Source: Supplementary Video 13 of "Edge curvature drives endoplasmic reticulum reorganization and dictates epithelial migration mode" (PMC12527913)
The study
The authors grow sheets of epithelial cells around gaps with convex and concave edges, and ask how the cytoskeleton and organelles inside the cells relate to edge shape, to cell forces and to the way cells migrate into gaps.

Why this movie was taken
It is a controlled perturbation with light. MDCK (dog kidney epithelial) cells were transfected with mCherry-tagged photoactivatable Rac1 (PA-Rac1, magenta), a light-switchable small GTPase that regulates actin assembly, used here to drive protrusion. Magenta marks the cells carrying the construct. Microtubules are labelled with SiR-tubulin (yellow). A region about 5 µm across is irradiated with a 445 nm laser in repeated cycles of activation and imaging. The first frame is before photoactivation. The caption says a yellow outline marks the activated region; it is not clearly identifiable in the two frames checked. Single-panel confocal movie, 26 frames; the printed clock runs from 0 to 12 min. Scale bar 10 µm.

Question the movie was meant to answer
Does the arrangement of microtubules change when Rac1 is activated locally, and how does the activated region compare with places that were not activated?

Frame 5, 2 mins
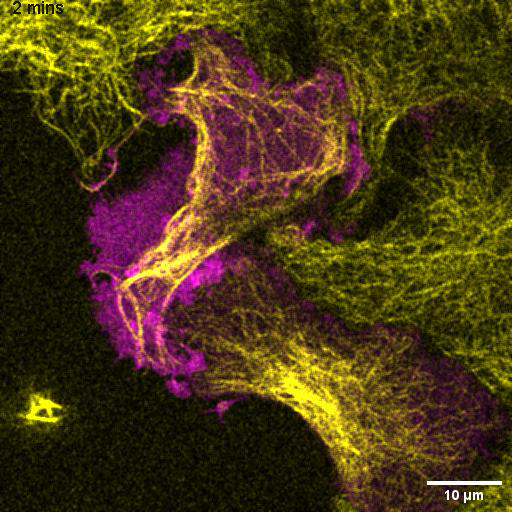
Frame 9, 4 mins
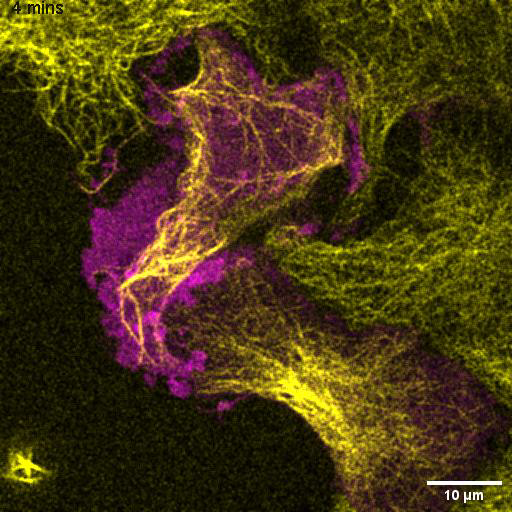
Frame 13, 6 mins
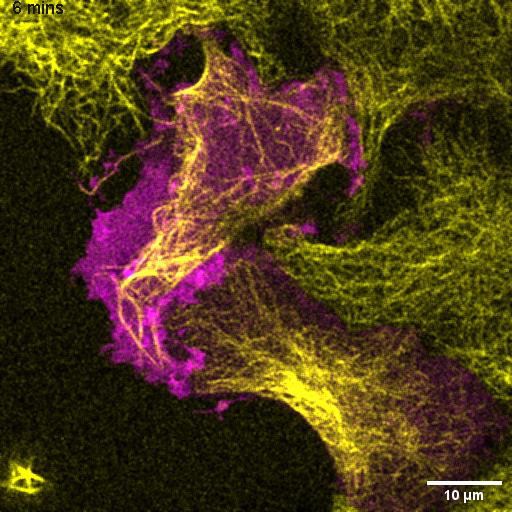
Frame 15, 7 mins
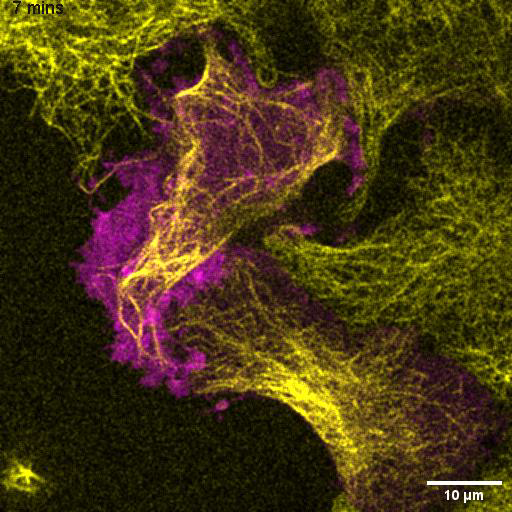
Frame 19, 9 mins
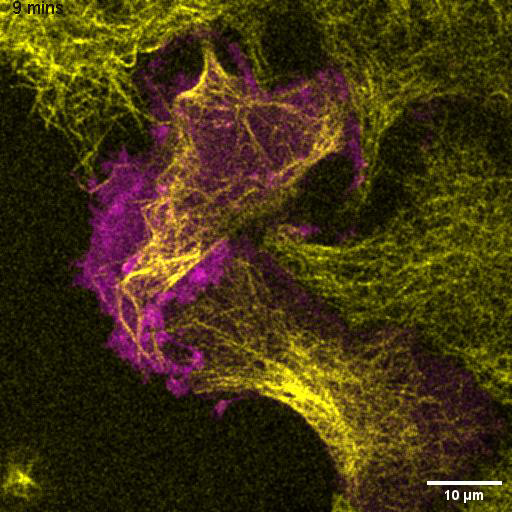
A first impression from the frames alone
A new concave free edge forms opposite the target and gathers a microtubule arc while the activated concave edge loses its bundle. Seen: a cleft opens from about frame 5 and widens to the end. Microtubules gather and sharpen along its new concave rim over the same minutes in which the activated edge disperses. Inference: in one cell, edge concavity appears to promote bundling within minutes, and Rac1 activation overrides it. Tension redistribution, Rac1-driven rear retraction or simple crowding by the retreating membrane could explain it. This is an internal opposite-sign control that the experiment did not plan.

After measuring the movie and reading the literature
Microtubule band narrows along a retracting cell edge
In one cell driven forward by light, a gap opens on its far side and a microtubule band that was already there becomes narrower and brighter along the new edge, with no measured gain in total microtubule signal.

What could not be tested comes first. The movie has no unlit control, no actin label and no gap made without Rac1, so neither the cause of the retraction nor any effect of curvature can be isolated. Everything below is one cell in one movie.

Seen: the activated edge disperses its microtubule bundle as the authors say (peak 148 to 53, tilt to 31 degrees by f14). On the far side a gap opens to about 75 um2. The area was first filled with the cell's own mCherry signal and emptied, leaving remnants, so it is a real retraction. Emptying shows in the first interval, too early to say that light began it.

A microtubule band lies along the new rim, but it was there and parallel in the first frame. It narrows from 5.7 to 2.9 um and, in an overlapping sector, from 7.9 to 3.5 um; its peak rises; total signal within 6 um of the moving edge stays flat (399 to 391, 306 to 319). A concave edge that does not move shows no rise. This argues against added microtubules and for narrowing by the retreating edge.

One count goes against the simplest version. From a fixed inner line to the edge, signal falls by 26-27%, and fixed boxes fall as well. Pure compression would keep that total. So part of the signal is lost or leaves the area, and movement of inner microtubules towards the rim is not excluded. The coherence of the static control edge also drifts down (0.50 to 0.38), and in the second sector the peak does not come nearer to the edge. I put retraction-led narrowing at 0.7 and concavity-driven bundling at 0.2.

The cleft is not a clean opposite-sign control. The same cell opens a top-left gap on the activated flank, with a sharper arc (alignment 0.12 at f1, 0.27 at f4, up to 0.89 at f16, 0.64 by f26), and a third gap by eye. A gap lined mainly by non-expressing cells widens. The one other PA-Rac1 movie shows no far-side retraction and has no microtubule label.

Known: parallel bundles at concave edges and dispersal on Rac1 activation are in the source paper, which leaves the cleft unmarked. Rac at one side raising Rho at the other is published in HL-60 cells. In U2-OS cells active Rac1 promotes edge-parallel microtubules, a caution against 'override'. What is left as new is a short time course in one cell; the next test is gaps opened without Rac1, with actin and single microtubules followed.

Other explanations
1. Concavity promotes bundling and Rac1 overrides it (first reader). For: paper's fixed-cell correlation; density within 2.5 um of the rim rises (58 to 88, 44 to 56); turning of filaments at the top-left gap. Against: band and alignment precede the cleft, no gain in total, curvature without trend. Needs curvature changed without retraction: not available. 0.2.
2. Rac1-driven long-range contraction opens the cleft. For: published in HL-60 cells; retraction (0.13-0.20 um/frame) runs with protrusion (0.32). Against: loss in the first interval; a gap on the activated flank and one mainly between non-expressing cells also grow; 0 of 1 in Video 14. Concerns cause of the cleft, so can hold together with the best explanation. 0.45.
3. Spontaneous opening or general stress. For: several gaps grow. Against: lower free edge, beside another expressing cell, does not move. 0.45.
4. Bleaching, focus or drift only. Bleaching to about 0.7 is real and corrected with two reference areas that differ, so totals carry perhaps 10% or more uncertainty (inference); the 4-um edge movement cannot come from it. 0.05.

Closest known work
Nearest: PMC12527913 (source, opened): same parallel bundles at concave edges and opening on Rac1 activation. Left as new: only the time course of a rim band narrowing as an edge retracts, in one cell.
PMC13279283 (opened): local Rac raises RhoA at the opposite side through tension and mTORC2 in HL-60 cells; tension-to-Rho also in resuspended epithelial cells including MDCK. No microtubules, no spread sheet.
PMC9866147 (opened): macrophage rim bundles of microtubules fade where actin ruffles form; no retraction cleft.
PMC3404095 (opened): active Rac1 in U2-OS cells (and PtK1, as cited there) promotes microtubules PARALLEL to the edge, against a simple Rac1 override.
PMC4029798 (opened): local PA-Rac1 in PC-3 cells gives reversible lamellipodia; no microtubules in passages read.
PMC6863396 and PMC4766498 (abstract only): membrane tension in rear retraction; Rho GTPases in protrusion and retraction.

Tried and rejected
Fixed boxes were poor tests because the edge moves through them, but they fell and that is reported. First hole mask merged with a neighbouring gap from f18; bounded window used instead. One script failed on a flipped normal and was rerun. Activated-edge finder loses the edge after f14-18, so only its peak is used later. Curvature fits scatter too much to test against bundling. A moving-edge band was not run at the top-left gap.

